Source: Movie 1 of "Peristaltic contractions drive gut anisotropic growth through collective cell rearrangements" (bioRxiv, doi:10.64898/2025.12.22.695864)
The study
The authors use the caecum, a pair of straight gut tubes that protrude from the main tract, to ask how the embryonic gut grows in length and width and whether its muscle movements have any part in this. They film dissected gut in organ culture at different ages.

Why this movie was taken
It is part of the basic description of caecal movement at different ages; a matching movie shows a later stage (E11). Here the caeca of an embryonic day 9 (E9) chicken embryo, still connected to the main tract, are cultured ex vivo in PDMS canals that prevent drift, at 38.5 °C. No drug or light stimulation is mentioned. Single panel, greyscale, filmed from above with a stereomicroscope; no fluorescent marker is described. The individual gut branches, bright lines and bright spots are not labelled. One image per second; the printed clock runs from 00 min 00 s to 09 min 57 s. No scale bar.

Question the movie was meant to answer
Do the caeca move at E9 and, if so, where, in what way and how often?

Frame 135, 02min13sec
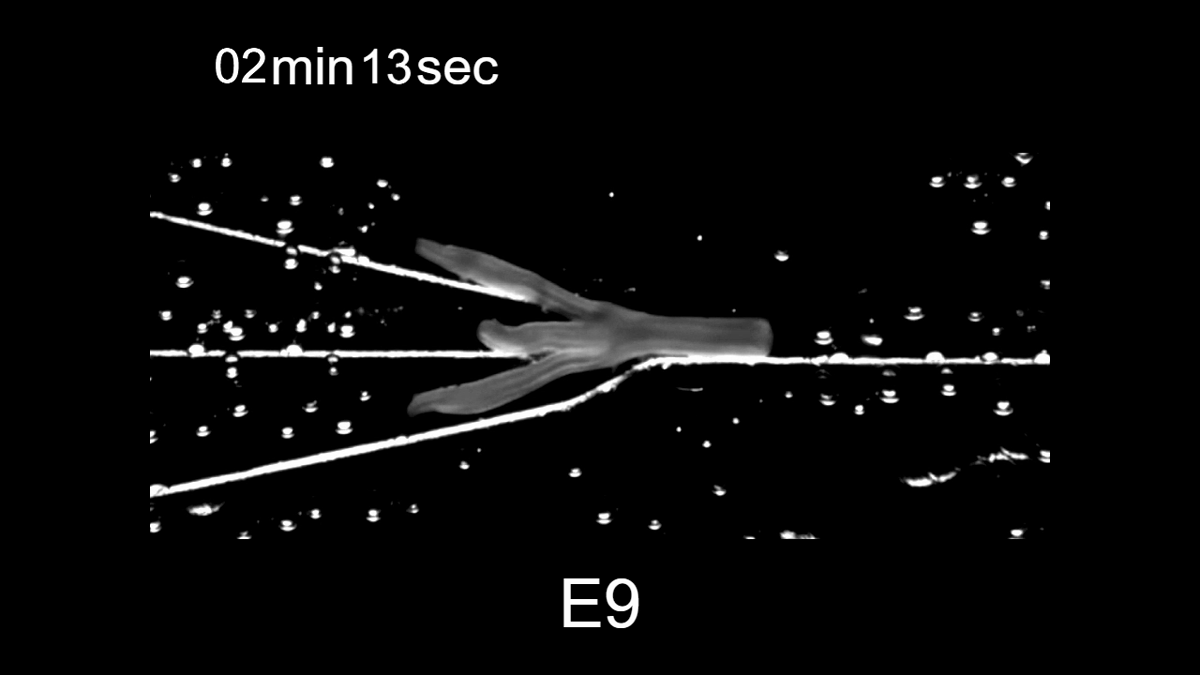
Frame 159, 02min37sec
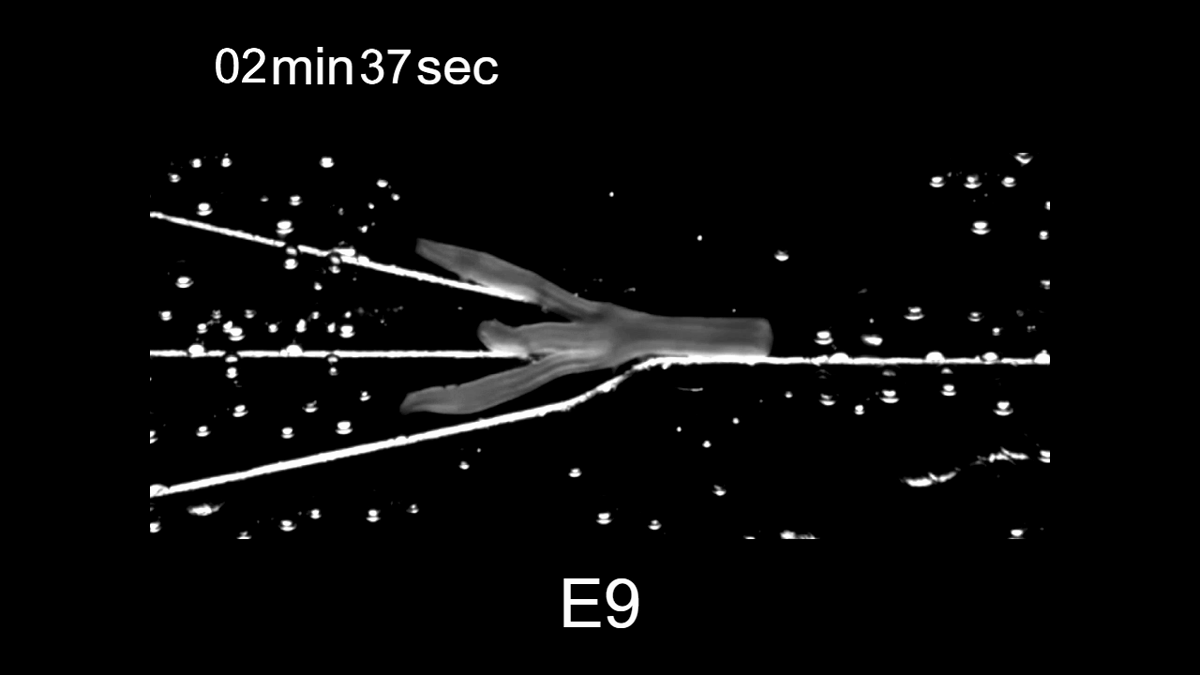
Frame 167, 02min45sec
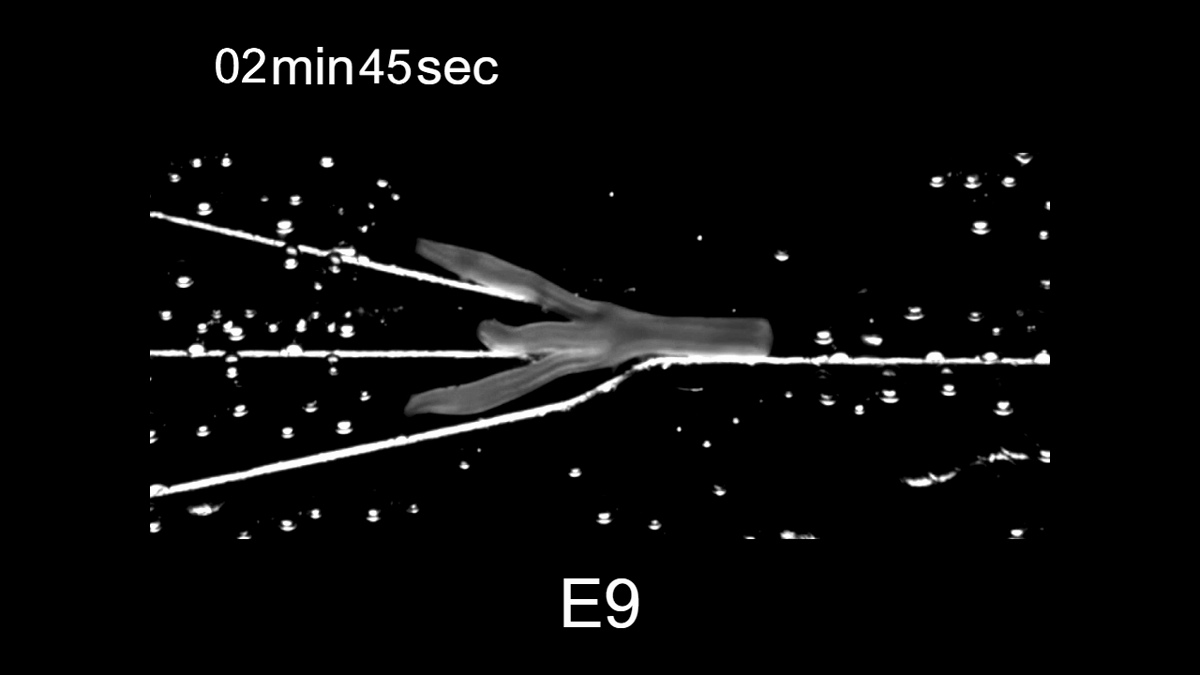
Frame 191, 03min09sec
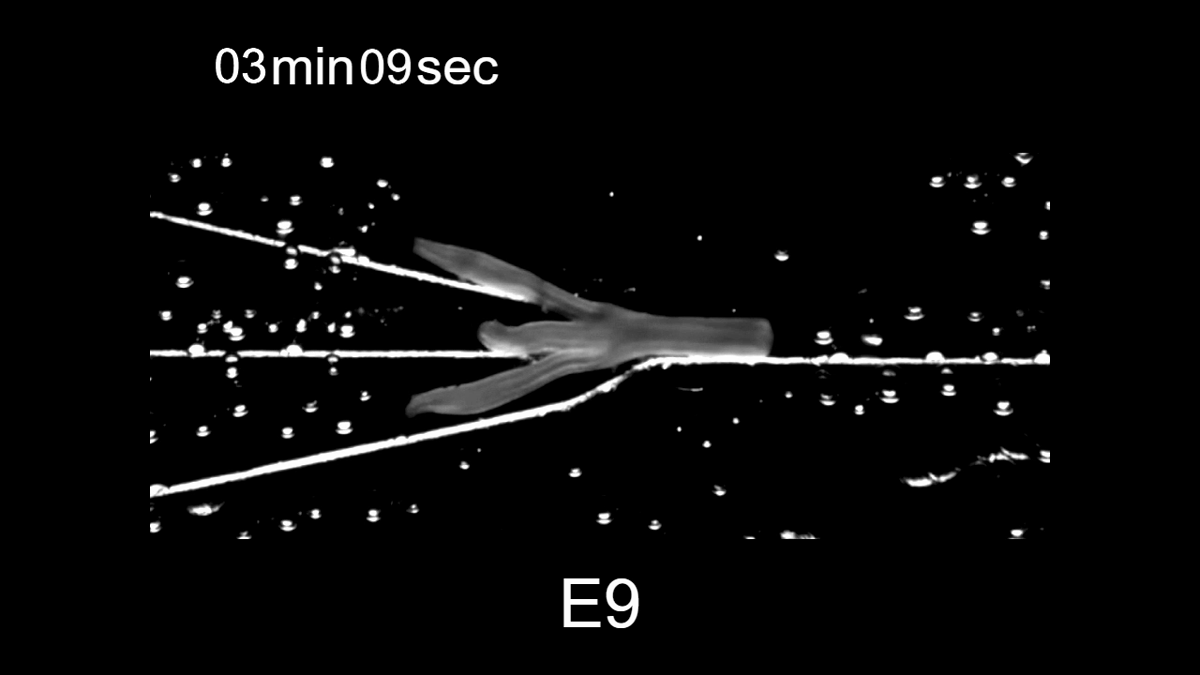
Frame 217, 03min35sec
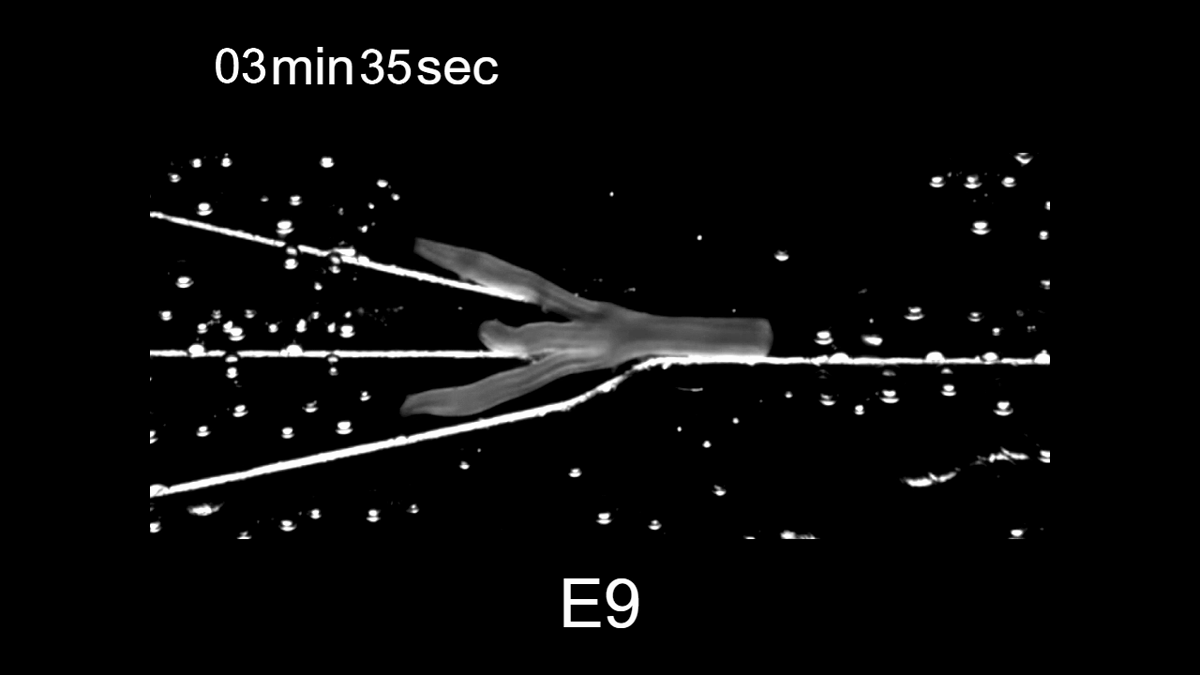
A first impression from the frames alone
Constriction rings crawl near the blind end and run in the body, in both directions, with the change of pace at about the same place. In this caecum, inward rings creep for about 15-25 s in the outer quarter (about a twentieth of a caecal width per second in the ring measured), then cross the body in about 7-10 s. The fullest example runs from 02:01 to 02:35, and the pattern returns at 03:05-03:37, 04:15-04:32, 05:19-05:37 and 08:13-08:51. The two outward waves (01:02-01:16 and 06:19-06:50) show the mirror image: fast in the body, then slow and dying near the tip. Because the change follows place and not direction, it points to a lasting boundary in the tissue. Circular muscle is reported to reach the caecal tips last, from about E8.5, so the slow zone may be newly differentiated, poorly coupled muscle. That cause is inference. If correct, conduction speed would be a live readout of the muscle differentiation front.

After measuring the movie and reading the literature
Gut contractions slow near the caecum's blind end
In one embryonic day 9 chick caecum all seven contraction rings measured travelled more slowly near the blind end than in the body, whichever way they were going; older caeca mostly show distal slowing too, but the cause was not tested.

What could not be tested comes first: this is brightfield film, with no stain, calcium signal or coupling blocker, so no cellular cause can be shown.

The first reader saw rings creep near the blind end of the lower E9 caecum, then run through its body, with outward rings doing the reverse. Plotting width and brightness along the straightened tube shows this in 7 of 7 listed waves, at the stated times. Inward rings go at 1.2-2 px/s in the outer quarter and mostly 8-13 px/s in the body; outward rings fall from about 9 to about 4 px/s or less and fade. The other caecum has 5 of 5 slow inward crawls, but its outward waves, trackable only further in, slow distally in 2 of 5.

The description needs softening. The change is a steep gradient over 20-30 px. Its fitted place is 60-68 px in 6 of 7 waves, and 74 px in the last inward one. Outward waves change less than inward ones. Successive inward waves also take longer. Position explains most of the speed, but direction, origin and time matter.

In older caeca, outward waves slow distally in 18 of 19 tracked; inward waves are slower distally in 8 of 11, but only 2 of 5 at E10. The two-way form is therefore seen at E9, E11 (mild) and after three days' culture from E10 (strong), and not shown at E10. These are hand-guided waves from about one specimen per movie.

Is the slow end newly formed muscle? Rings at s=50-60 are mostly as deep as in the body, a late muscle marker is already in the tips by E8.5, and the distal half stays slow in the cultured caecum. For the idea: the tips gain muscle last, rings at the very tip are shallow, and E11 is only mildly graded. It remains possible but is not supported over other causes, such as coupling, pacemaker cells or wave start-up.

On a rough inferred scale, the slow end runs near the usual embryonic speed; the fast body may be the unusual part.

The source paper plots hooked distal traces in Fig. 1e and strongly curved traces in Fig. 1f, but I found no comment on speed in its text. The nearest paper compares caecal speed by direction, not position; another reports waves vanishing distally. What is left as new is the speed profile within the caecum. It is a real, modest finding; its use as a readout of a differentiation front is not established.

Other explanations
1. Newly differentiated, poorly coupled muscle at the tip (first reader), about 20%. For: aSMA reaches the tips only from E8.5; I1-I2 rings are shallow at s=20-30 and O1 is shallow distally; the E11 gradient is mild (ratios mostly 1.3-3), as maturation would predict. Against: CALPONIN1 is in the tips at E8.5; rings at s=50-60 are mostly as deep as in the body; after three days' culture from E10 the distal half is still slow (outward 3.4-4.6 against 41-79 px/s). Different specimens, setups and culture make the age comparison weak. Coupling unmeasured.
2. Waves slow near their origin, partial, about 25%. For: I3 and I4 start near s=40; several E10 inward waves starting distally. Against: O1 and O2, started at the junction, slow there too (2 of 2), as do 18 of 19 later outward waves.
3. Recovery or fatigue, about 15%. For: successive inward transits lengthen. Against: I5 follows the longest rest (about 112 s against 53-70 s) and is slowest.
4. Tilt or tissue sliding, under 5%: a sixfold change needs about 80 degrees; tip motion is at most 10 px; in Movie 4 the slow part lies before the hook.
5. Fluid pushed to the blind end, hiding the ring: may explain outward rings fading (distal widening), not the inward crawl, which comes first.

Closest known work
Nearest: PMC8874353 (Shikaya 2022; opened): bidirectional caecal waves at E8 and E12, with caecal velocity compared by direction before and after separation. Left as new: speed as a function of position within the caecum. Its supplementary figures were not seen.
PMC5319669 (Chevalier 2017; opened passages): caecal waves start at E9 with a closed muscle ring; speed by gut region; aboral and abanal speeds equal; fast 'shadows' at 70-350 um/s in the caecum under CoCl2. No within-caecum profile in the passages read.
PMC11903454 (2025, caecum wave origins; opened passages): same organ; at E10 many waves from P1 vanish near D3, like the fading outward rings here; thin proximal and thick distal portions. No speed data found.
PMC9465477 (commentary; opened passages): models constant 30 um/s.
PMC12680748 (muscle map; opened passages): tips gain aSMA last (E8.5), CALPONIN1 present there at E8.5.
PMC11458798 and PMC7757374: search openings only, not opened; coupling in mouse gut waves and human gastric conduction velocity.

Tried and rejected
Sharp fixed boundary: rejected (gradual, I5 shifted). Simple recovery: rejected (longest rest, slowest crawl). Sliding and tilt: too small. Matching Fig. 1e E9 to either caecum: no match. Earlier claim of a direction-independent gradient at every age: narrowed after a check (E10 inward 3 of 5 against; E11 upper o1 against). Structure-tensor speeds were noisy, a cross-check only. E10+3 proximal-third values of 200 px/s in a check are a cap, so tenfold-plus ratios come from a check. One E10 ratio (0.18) and one E9 upper ratio (0.21) rest on implausible distal speeds (70, 34 px/s) and are probably tracking errors, but are counted against. Width beyond s=118 failed beside the ileum and was discarded. Searches found no closer result, in openly licensed papers only.

